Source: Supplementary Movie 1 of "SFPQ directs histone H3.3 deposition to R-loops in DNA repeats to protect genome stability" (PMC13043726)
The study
The authors lower the level of SFPQ in cultured human cell lines with small interfering RNAs and ask what the protein does at chromatin, in particular at repetitive DNA and at R-loops (an RNA:DNA hybrid plus a displaced DNA strand), and what this means for the chromosomes.

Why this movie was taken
It is part of the live-cell follow-up of mitosis. The cells are U-2 OS (human osteosarcoma) stably expressing histone H2B tagged with GFP, which labels chromatin, so nuclei and chromosomes appear bright on a dark background. They were transfected with siRNA against SFPQ; no control cells are shown in this file. Single grey-scale panel, no labels. The Methods give one picture every 10 min for 14-16 h; the file has 79 frames, but no clock or scale bar is visible in the frames checked, so the exact time span and scale are not known.

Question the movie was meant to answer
How do the chromatin and nuclei of SFPQ-depleted cells look and behave over time, including when cells divide?

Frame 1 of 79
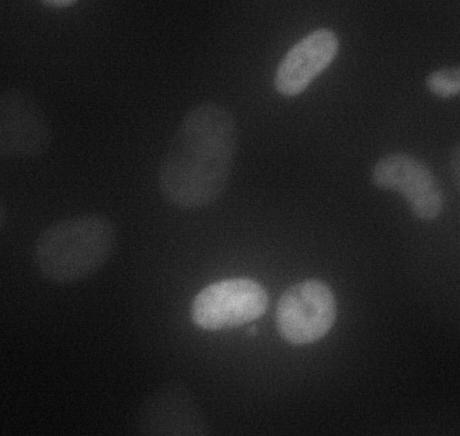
These osteosarcoma cells package their DNA around histones, and H2B-GFP built into the nucleosomes reports where the chromatin is and how tightly it is packed. In interphase the chromatin is spread through a nucleus bounded by lamina and envelope. At mitosis it condenses, the envelope breaks down, and the spindle pulls sister chromatids apart before new nuclei form. SFPQ normally binds RNA and takes part in transcription, splicing and DNA repair. The experiment asks whether chromosomes still segregate cleanly when it is depleted, since unresolved R-loops or damaged repeats could leave chromatids broken or joined, giving bridges, lagging chromosomes or micronuclei.

At the start every clearly visible cell is in interphase: chromatin fills smooth-edged nuclei, and none shows condensed chromosomes. In the bright pair of neighbours, perhaps sisters, one nucleus has a chromatin-poor hollow, probably a nucleolus, with a shallow furrow running to its edge. A small, faint H2B-positive body lies just outside the other, probably a micronucleus left by an earlier division, although a nuclear bleb or debris is possible. Another nucleus is bent like a bean. The large differences in brightness probably reflect unequal H2B-GFP expression and focus more than DNA content. U-2 OS cells are chromosomally unstable anyway, so without controls these features cannot be assigned to SFPQ loss.

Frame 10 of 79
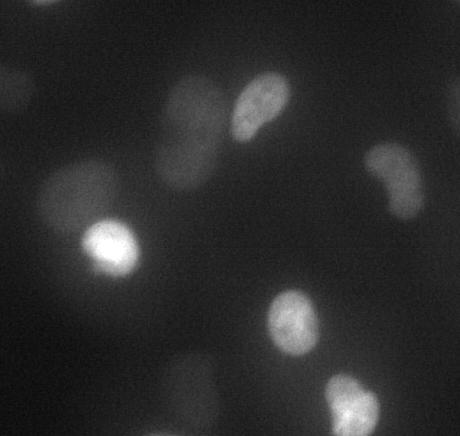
One cell of the bright pair is folding its nucleus and moving away, slowly at first and then abruptly in the last step. Its nucleus indents beside the small H2B-positive body, deepens into a horseshoe, then becomes compact and much brighter while its neighbour hardly moves. The same H2B is probably packed into a smaller footprint as the cell rounds and its nucleus thickens. Early mitotic condensation or shrinkage before death remain possible, but no separate chromosomes or fragments show. The notch may reflect cytoskeletal forces, perhaps near the centrosome; H2B cannot show this.

The small body travels with this nucleus in its notch, which argues against loose debris and favours a micronucleus or bleb. Elsewhere, interphase cells keep migrating: the elongated nucleus reaches a dim neighbour and becomes notched, and a lobed nucleus enters the field. Nuclear bending thus occurs in several cells without division, so shape alone does not indicate a segregation error.

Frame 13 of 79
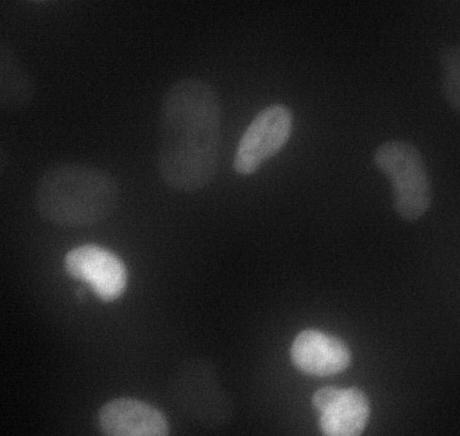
The compacted nucleus reopens rather than entering division, so its earlier change looks like reversible folding. It stays compact at first, with a dense H2B-GFP band across an otherwise filled, smooth-edged nucleus. It then spreads into a bean shape and dims as the cell drifts past its faint neighbour. The band is probably chromatin overlapping in a fold, because a metaphase plate would leave little H2B signal around it. This recovery argues against mitotic condensation or death, although some of the final dimming may be imaging, since the background falls too. The small H2B-positive body still sits in the notch, strengthening the case for a micronucleus or bleb.

The other cells remain in interphase. The elongated nucleus separates from its dim neighbour and its notch grows shallower, consistent with relief of a local force. An oval nucleus barely moves, then abruptly turns and shifts beside the lobed nucleus, whose side lobe persists. That lobe may be a more stable deformation of the lamina, but its origin, including any link to SFPQ loss, is not shown.

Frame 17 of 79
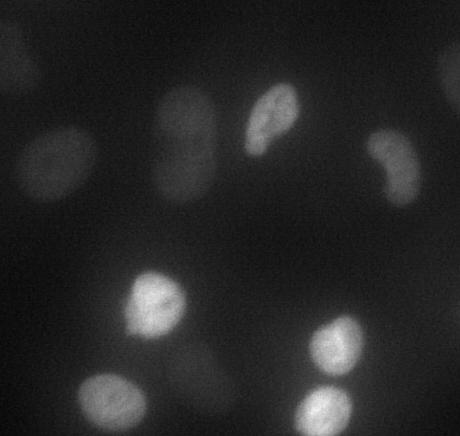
The bright migrating cell folds and compacts its nucleus again, then spreads it without entering mitosis. The bean-shaped nucleus fills in its notch and rounds up, H2B-GFP brightens sharply, and the nucleus then enlarges and dims to show a chromatin-poor streak, a nucleolus or furrow. Repeated recovery favours thickening under cytoskeletal force over condensation, although the background also brightens briefly at the peak. The small H2B-positive body now forms a pointed corner continuous with the nuclear outline, so a bleb becomes more plausible than I suggested, though an overlapping micronucleus would look similar.

The lobed nucleus becomes a smooth oval, so its lobe was not the stable deformation I proposed, unless rotation hides it. Its neighbour turns and keeps a bright ridge, probably a fold. The elongated nucleus regains its notch while clear of the dim nucleus, so contact is not required. That dim nucleus now has a clearer waist: a bilobed nucleus or two overlapping ones. No cell divides.

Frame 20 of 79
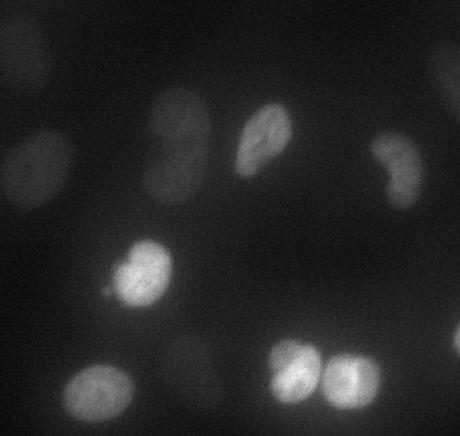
The bright migrating cell pulls its nucleus away from the small H2B-positive body, which shows that the two are not broadly joined. The body first trails as a pointed spur, then lies beyond a dim gap. This swings the balance back toward a micronucleus, though a bleb on a chromatin-poor neck, or a thin DNA thread too faint to see, could look the same. Meanwhile the nucleus creases sharply on the same side and then partly relaxes, another reversible deformation.

The two neighbouring cells swing around each other until their nuclei lie side by side, probably through active crawling. The nucleus I called a smooth oval again shows a cleft and a dimmer lobe, so rotation or focus may have hidden that lobe. Its bright zone probably marks overlapping, thicker chromatin. The other nucleus keeps its bright ridge within an otherwise filled outline, which favours a persistent fold over a metaphase plate. No cell enters mitosis.

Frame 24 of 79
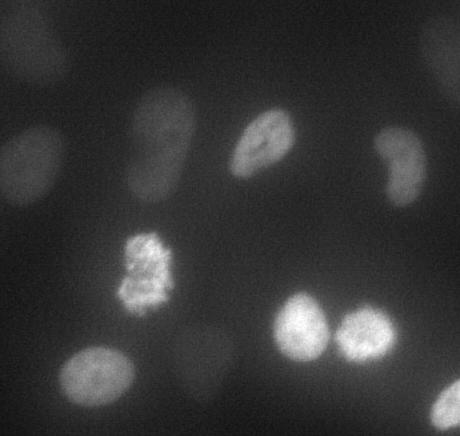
Two SFPQ-depleted cells now enter mitosis, the first to do so in this movie. Followed back, they are the bright neighbours of the first frame, so entering within about a frame of each other strengthens the guess that they are sisters. In the migrating cell, the folded nucleus breaks up into dense clumps around a notch and then into a ragged mass with knobbly edges. This looks like prometaphase: condensed chromosomes, probably freed by envelope breakdown, are not yet aligned after two further frames. The small H2B-positive body gives way to a faint haze in the notch as condensation begins and is then lost; it may have joined the chromosomes, or be hidden or out of focus.

The ridged nucleus moves faster. It goes from a smooth outline to a dense bar, probably a metaphase plate seen edge-on, within one frame (nominally 10 min). The bar then becomes a ragged disc with a dimmer centre, most simply the same plate turned face-on by spindle rotation; loss of alignment is less likely but possible. Its earlier ridge may therefore have been partly premitotic chromatin rather than only the fold I favoured.

The adjacent nucleus loses its cleft but stays smooth and in interphase. No chromatids have separated, so segregation remains untested.

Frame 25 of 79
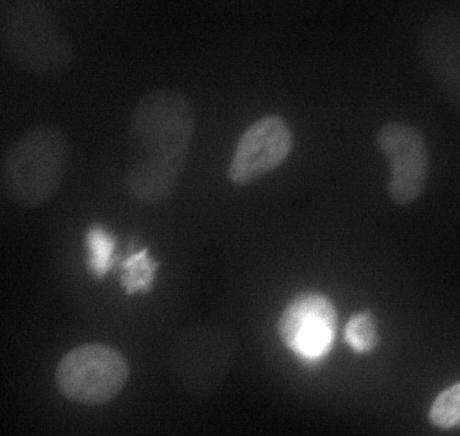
Both mitotic cells have now separated their chromosomes, so segregation can be judged for the first time. Cohesin has probably been cleaved, letting the spindles pull sister chromatids apart. In the migrating cell, one ragged mass becomes two compact ones within a single interval, so I may have underestimated its alignment at frame 24, or it passed through metaphase between frames. One set is a dense plate, probably nearly edge-on. The other is ringlike with spiky projections, probably chromosome arms seen more face-on. Faint H2B-positive strands and haze lie beside the spiky set and in the gap; they could be trailing arms, a lagging chromosome or a bridge, or out-of-focus light.

The neighbouring disc is replaced by a smaller mass and an intense patch overlapping the adjacent interphase nucleus, most simply its sister set with the signals added together. This supports a rotated plate over lost alignment. The overlap prevents comparison of the sets and could hide a bridge.

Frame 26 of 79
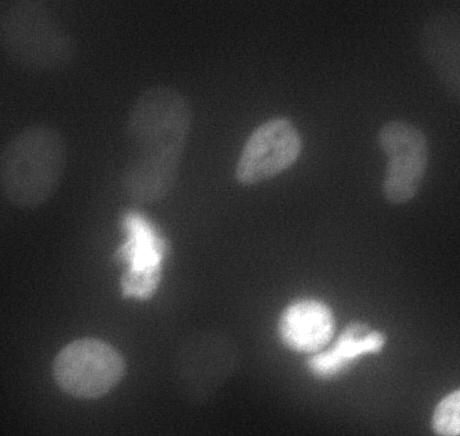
Each dividing cell still has two chromosome sets, but the sets now overlap in view. In the migrating cell, the two masses just seen apart held nearly equal H2B-GFP (about 53:47), as expected of sister sets in anaphase. They are now replaced by one ragged, still-condensed mass. Its intense upper zone and dimmer lower lobe are most simply explained by the sister sets crossing as the spindle turns, with their signals adding together; the upper zone is also softer-edged, as if it lay at another height. Sets pulled back together by unresolved bridges remain possible but are less likely. No discrete bridge is visible.

The neighbouring cell now has a dense bar, narrowed in the middle, with a dimmer lobe alongside. This is probably the two sister sets lying end to end, one edge-on and the other tilted behind it. The mass that stood free one frame earlier carried only about 44% of the earlier plate's signal, which fits one sister set better than an undivided plate with misplaced chromosomes. The adjacent nucleus, now free of the overlapping patch, is smooth, round and still in interphase; its brightness largely follows that of the whole field.

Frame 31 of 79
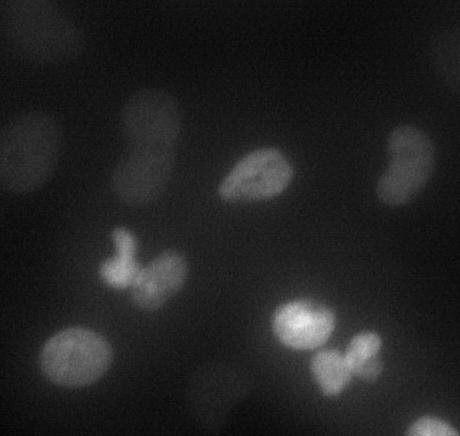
Both mitotic cells leave division with two daughter chromatin masses, so each set of chromosomes has been partitioned, but the daughters look misshapen and remain close together. In the migrating cell, the ragged mass resolves into two lobes and then two bodies. One becomes a smooth, dim oval, which suggests chromatin decondensing inside a new envelope, while its sister stays brighter, at first blurred as if at another height, and then becomes club-shaped. They still meet at a narrow junction, where a small bright bead sits in two successive frames. This could be a short chromatin bridge or a lagging chromosome, or simply nuclei touching or overlapping.

The neighbouring cell's sets, partly hidden over the adjacent nucleus, emerge as a heart-shaped nucleus and a bilobed one, also touching. Late-incorporated chromosomes or bridge tension could make such lobes, but so could folding during envelope assembly. This outcome supports completed segregation with overlap in view, rather than a collapse of the chromosome sets at frame 26.

The adjacent nucleus stays smooth and uncondensed. Without controls, none of these shapes can be assigned to SFPQ loss.

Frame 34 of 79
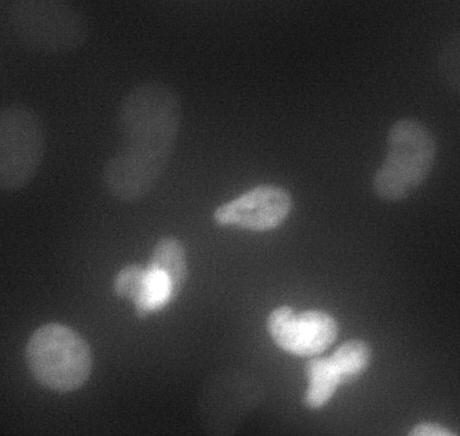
Both daughter pairs are rebuilding interphase nuclei, but the sisters press over each other instead of moving apart. In the migrating cell's pair, the club-shaped nucleus opens into a hook, then swings across its oval sister. Its free arm becomes broader and dimmer, as expected if chromatin is still decondensing. The intense patch in the last step lies where the two nuclei cross, so it is most simply their H2B-GFP signals added together, and the smooth, unfragmented outlines argue against death. This growing overlap makes simple overlap a likelier source of the earlier bead, though it could hide a bridge. The neighbouring pair likewise overlaps, then forms a Y-shaped mass.

Incomplete abscission, failed cytokinesis or a chromatin bridge could keep sisters close, as could crowding; H2B shows no cell membranes.

The adjacent interphase nucleus regains a deep cleft and side lobe, so its smooth phase was temporary. The teardrop-shaped nucleus shifts and narrows abruptly in the last step, consistent with migration forces.

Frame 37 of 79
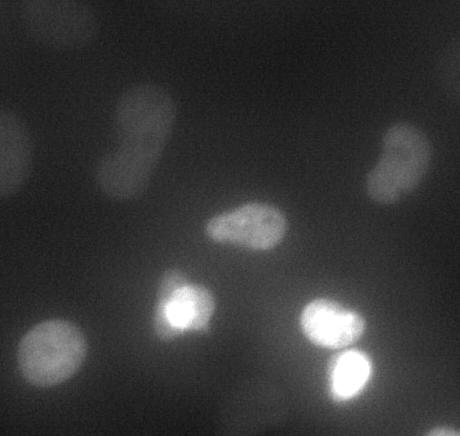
The two daughter pairs draw closer still, and each now looks like a single compact body. In the migrating cell's pair, the hooked nucleus pulls in its free arm and becomes rounder, while its dimmer sister shows first as a cap on one side and finally as a fringe around it. The intense core is probably stacked chromatin. The pair also shifts as a unit, which fits two nuclei sharing one cytoplasm after failed cytokinesis, or sisters still tethered, but could equally be two cells crawling together.

The Y-shaped pair first fills in to a triangle, then develops a bright core and ends as a smooth oval. Its footprint and its total H2B-GFP, corrected for frame brightness, stay the same over the last step, so the chromatin does not shrink further; the uniform glare is mostly signal saturating in a brighter frame. Stacked sisters in a rounding cell explain this best. Renewed mitosis is unlikely so soon after division, and pyknosis, the chromatin shrinkage of a dying cell, is not supported: no fragments appear and no signal is lost.

The adjacent nucleus's cleft becomes shallower, and the teardrop nucleus's narrow end broadens, again reversible interphase reshaping.

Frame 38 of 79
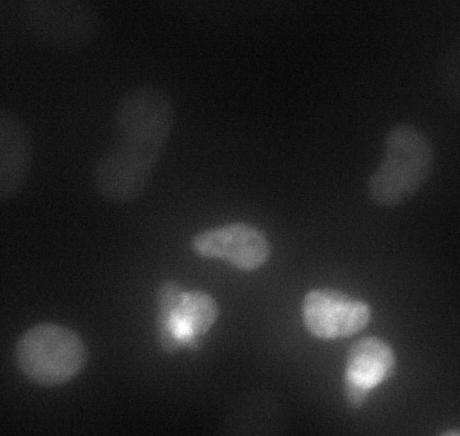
The compact oval daughter pair opens out again, which favours two sister nuclei stacked in a cell that briefly rounded. Chromatin collapsing in a dying cell would not be expected to re-expand. Here the pair's footprint widens by about a sixth without losing H2B-GFP, and it shows a dimmer rounded portion on one side of a bright core and a faint, pointed lobe on the other. The core is probably where the sisters overlap; the lobe could be the edge of the underlying nucleus or chromatin drawn out by tension. The dimming is mostly imaging, since the whole field darkens, but the changed outline is not.

The migrating cell's daughters also remain stacked: their bright core persists, looking smaller mainly because less of it saturates, and the dimmer sister still shows around the other's edge. Neither pair has separated, so shared cytoplasm or a hidden chromatin bridge remains possible.

The teardrop nucleus moves toward this pair and curves inward along its near side, while the adjacent cleft nucleus broadens; both stay in interphase.

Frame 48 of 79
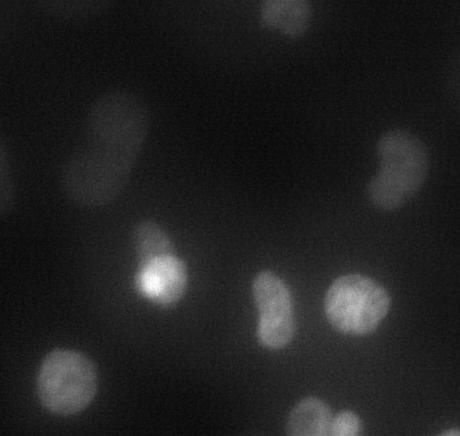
The daughter nuclei of both divisions are now sliding apart, which supports overlapping sisters over a single collapsed mass, but neither pair fully separates. In the migrating cell's pair, the dim sister extends as a tapered lobe from beneath its rounder sister, then shortens again. The bright core that persists is probably their remaining overlap. A shared cytoplasm, a hidden bridge or simple crowding could keep them together. A small H2B-positive corner, briefly a faint separate speck, appears at the rounder nucleus's edge, possibly a bleb or micronucleus.

The neighbouring pair shifts abruptly toward the field edge while still compact, then resolves into two touching bodies, further weakening the pyknosis reading. One looks smaller and brighter, which could reflect unequal segregation, but the edge cuts the pair off and thickness may differ.

The adjacent cleft nucleus rounds up again, keeping a bright streak that is probably a fold, while the teardrop nucleus turns and moves toward it, becoming a slim, shallowly notched bean. No new mitosis begins.

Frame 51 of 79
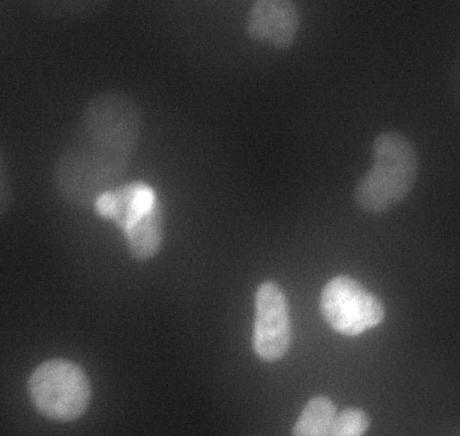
The migrating cell's daughter nuclei slide past each other as they travel together, which strengthens the case for two stacked nuclei. The dimmer sister first shortens ahead of the brighter one, then extends behind it, so the two have swapped places or rotated as a unit. The intense, sharp-edged wedge in the last step fits summed H2B-GFP where they cross. Moving together suggests a shared cytoplasm or a tether, but does not prove either.

The brighter sister also grows a corner into a rounded knob joined by a broad, dimmer neck. This looks like a nuclear lobe, possibly drawn out by cytoskeletal force or residual chromatin tension; an overlapping micronucleus is less likely but possible.

The neighbouring pair stays touching, and its smaller member looks larger as more enters view, weakening the unequal-segregation idea I raised. The cleft nucleus becomes notched and lobed again, while the teardrop nucleus straightens. The brighter background exaggerates their final brightening, and no new mitosis begins.

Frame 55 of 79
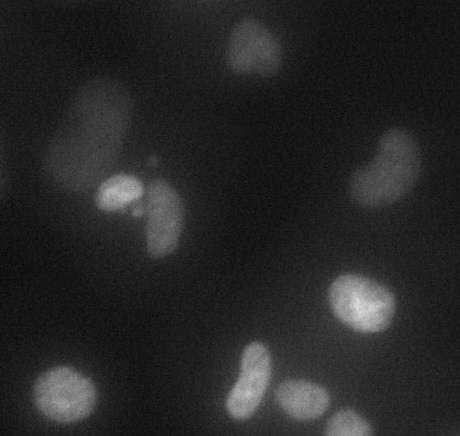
Both daughter pairs now come apart, confirming that the compact bodies were overlapping sister nuclei and making a short, thick chromatin bridge unlikely. A fine DNA thread or shared cytoplasm would be invisible here. In the migrating cell's pair, the bright sister first bends into an arch as its dim lobe swings down, then becomes a small, smooth oval beside its larger, dimmer sister. The lobe shrinks from view, supporting a deformable nuclear extension. The size difference could mean unequal segregation, but the smaller nucleus may simply be thicker.

Two small H2B-positive bodies are exposed: one between the sisters, first seen as a bright spot at the dimmer nucleus's edge, and one that began as a spur at that nucleus's tip and now lies beyond a gap. They are probably micronuclei, perhaps from mis-segregated chromatin or the pre-existing body, although thinly connected blebs remain possible.

The neighbouring daughters separate into smooth ovals. The cleft nucleus deepens its notch, then rounds up; the teardrop nucleus bends while migrating toward the daughters.

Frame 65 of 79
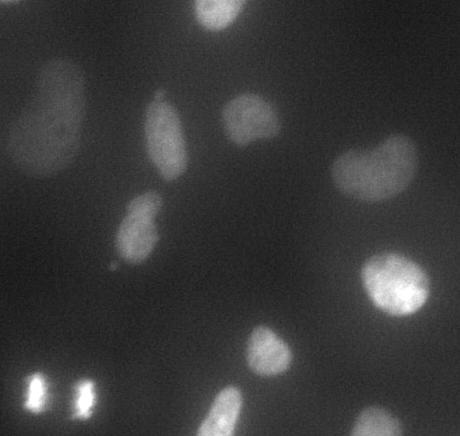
A third SFPQ-depleted cell, beyond the teardrop nucleus, divides, giving the clearest segregation yet. Its round nucleus first shrinks, still smooth, and then becomes ragged and clumpy with a few outlying clumps, probably prometaphase. It then forms a dense, edge-on metaphase plate, with faint wisps beside it that may be chromosome arms or late-congressing chromosomes. The sister sets part as compact, parallel plates with no H2B-positive bridge or laggard between them, though short protrusions project from their edges. From the last smooth nucleus to parted plates takes nominally about 50 min, prompt and orderly; ultrafine bridges could still be invisible.

The migrating cell's smaller daughter nucleus lengthens and dims until it nearly matches its sister. Their total H2B-GFP is equal within a few per cent, which argues against grossly unequal segregation and favours a temporarily thicker nucleus. The sisters touch again through a dim, tapered tip, then slide tip to tip and finally part; a thin chromatin link at that tip cannot be excluded. Each has a small body at its outer end. The one first seen between them moves around the smaller nucleus and ends beyond a narrow gap. The other stays apart for most of the interval, until its nucleus moves up and touches it. Having been seen detached, both are more likely micronuclei than broad blebs.

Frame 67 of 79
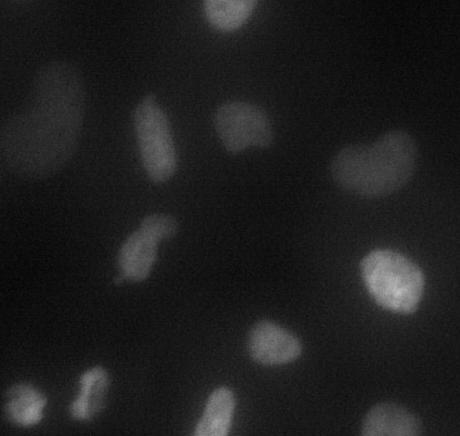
The third dividing cell finishes moving its chromosomes apart and begins rebuilding two nuclei. The sister plates first separate further and tilt while staying dense, as expected when the spindle elongates in late anaphase. In the next frame they are no farther apart but much broader and dimmer, so chromatin is probably decondensing inside new envelopes. The field darkens too, but the daughters fade far more than their interphase neighbours. One is a lumpy, rounded body; the other has a bright ridge bordering a dimmer lobe, perhaps a curved chromatin disc still unfolding or a fold in the new nucleus. The two carry equal total H2B-GFP and no H2B-positive bridge or laggard appears, supporting orderly segregation and showing that a folded daughter does not require a visible one.

The earlier migrating cell's daughters draw farther apart, weakening the idea of a short tether. The lower one bends, and its small body closes the gap until it touches the nucleus, while its sister's body blends into a taper. Both were seen apart from their nuclei before, so this probably shows micronuclei pressed against or overlapping the nuclei, though thin necks would be invisible.

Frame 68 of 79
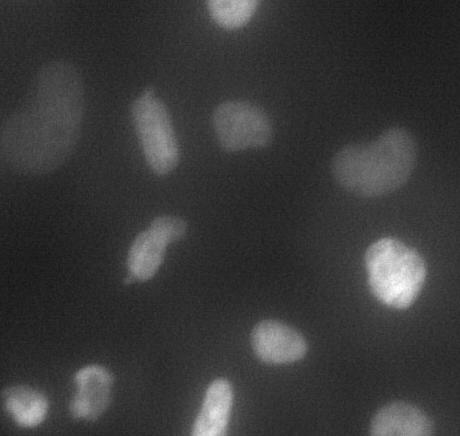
The third cell's daughters keep rebuilding interphase nuclei, each at its own stage. One daughter widens and evens out, its bright ridge now a curved rim around a dimmer, filled interior. This is probably a bent chromatin disc opening as the new nucleus imports protein and swells, which fits the unfolding I suggested better than a lasting fold. Its sister loses its lumpiness but stays more compact, with a shallow notch. They remain apart with no visible H2B-positive bridge.

The bright, previously clefted nucleus lengthens, gains a slight shoulder and looks coarsely mottled. Early prophase condensation is possible, but it is enlarging rather than rounding into clumps, and its brightening is imaging because the whole field brightens. Having misread this nucleus before, I would wait.

The migrating cell's daughters move slightly farther apart. The lower one keeps its small body at its tip and the upper one shows its pointed knob again, so both bodies persist in contact with their nuclei. Contact alone cannot tell a docked micronucleus from a bleb, but their earlier detachment favours micronuclei.

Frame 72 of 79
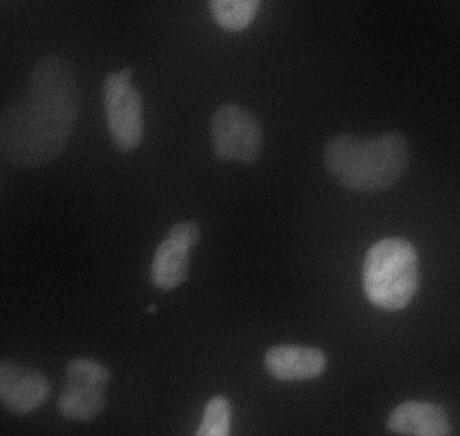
The migrating cell's lower daughter nucleus now clearly separates from its small H2B-positive body, strengthening the case for a micronucleus over a broad bleb. The body touches the nuclear tip at first, then lies beyond a dark gap that keeps widening. It travels farther than the nucleus rather than simply being left behind, as expected for a separate body carried in the cytoplasm, although a hair-thin chromatin thread would be invisible. In contrast, its sister keeps its knob in contact while migrating away. Because that nucleus earlier advanced onto a body lying clear of it, a micronucleus pressed against the leading end is at least as likely as a bleb.

The third cell's daughter nuclei enlarge and lose their dense chromatin, mostly in the first step, as nuclear import and decondensation probably continue. One becomes a smooth oval; the other loses its bright rim but keeps a waist, so its folded shape lasts longer than I expected. No bridge appears.

The mottled bright nucleus smooths into an oval without condensing further, so my prophase suggestion is not supported.

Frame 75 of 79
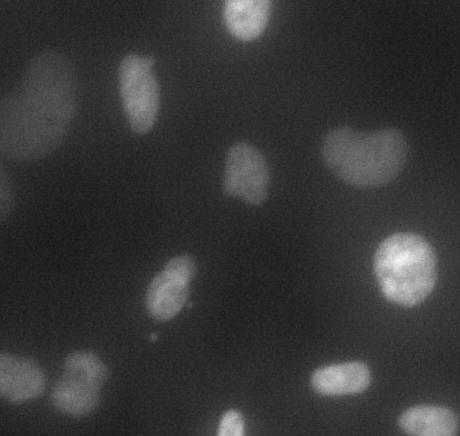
The migrating cell's lower daughter now seems to have two small H2B-positive bodies. A corner on the flank of its nucleus becomes a faint speck and then stands just clear of the edge, as if chromatin were budding outward. A micronucleus emerging from behind the nucleus, or a bleb on a thin neck, would look the same. The first body travels ahead of the migrating nucleus and the gap stops widening, even narrowing slightly, so the two probably share one cytoplasm. The upper sister moves the other way with its knob, probably the earlier detached body, still in contact at its leading end.

The bright nucleus gains a broad dense ridge, dents along its side, then becomes rounder, wider and coarsely patchy. Late G2 or early prophase is possible again, but no discrete chromosomes show, and the final brightening affects the whole field. Folding or rotation explains it equally well.

The third cell's daughters stay in interphase, one still waisted, so that shape outlasts the main phase of decondensation. A dim nucleus deepens its notch as its cell migrates.

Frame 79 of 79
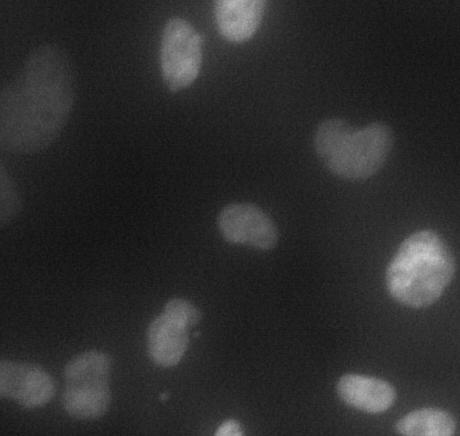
The movie ends with every visible SFPQ-depleted cell in interphase, its nucleus reshaping as the cell crawls. The migrating cell's lower daughter pinches its nucleus into a large body and a small lobe, probably a fold under cytoskeletal force. Both small H2B-positive bodies persist. The flank one stays close by, while the other runs farther ahead of the nucleus in its direction of travel before the gap levels off. A body leading the nucleus is not being dragged behind it on a thread; this fits a micronucleus carried in the advancing cytoplasm better than a bleb. The upper sister's knob flattens to a slight shoulder, which fits a body sliding over or under the nucleus, rotation out of view, or a reabsorbed bleb.

The bright nucleus gathers its H2B-GFP signal into a curved band beside a dimmer lobe without forming chromosomes, favouring a fold over prophase. The third cell's waisted daughter becomes straighter-sided, so that shape is relaxing slowly.

All three divisions seen produced separate daughters without a persistent visible bridge. Fine bridges would be missed, and without controls the small bodies cannot be attributed to SFPQ loss.

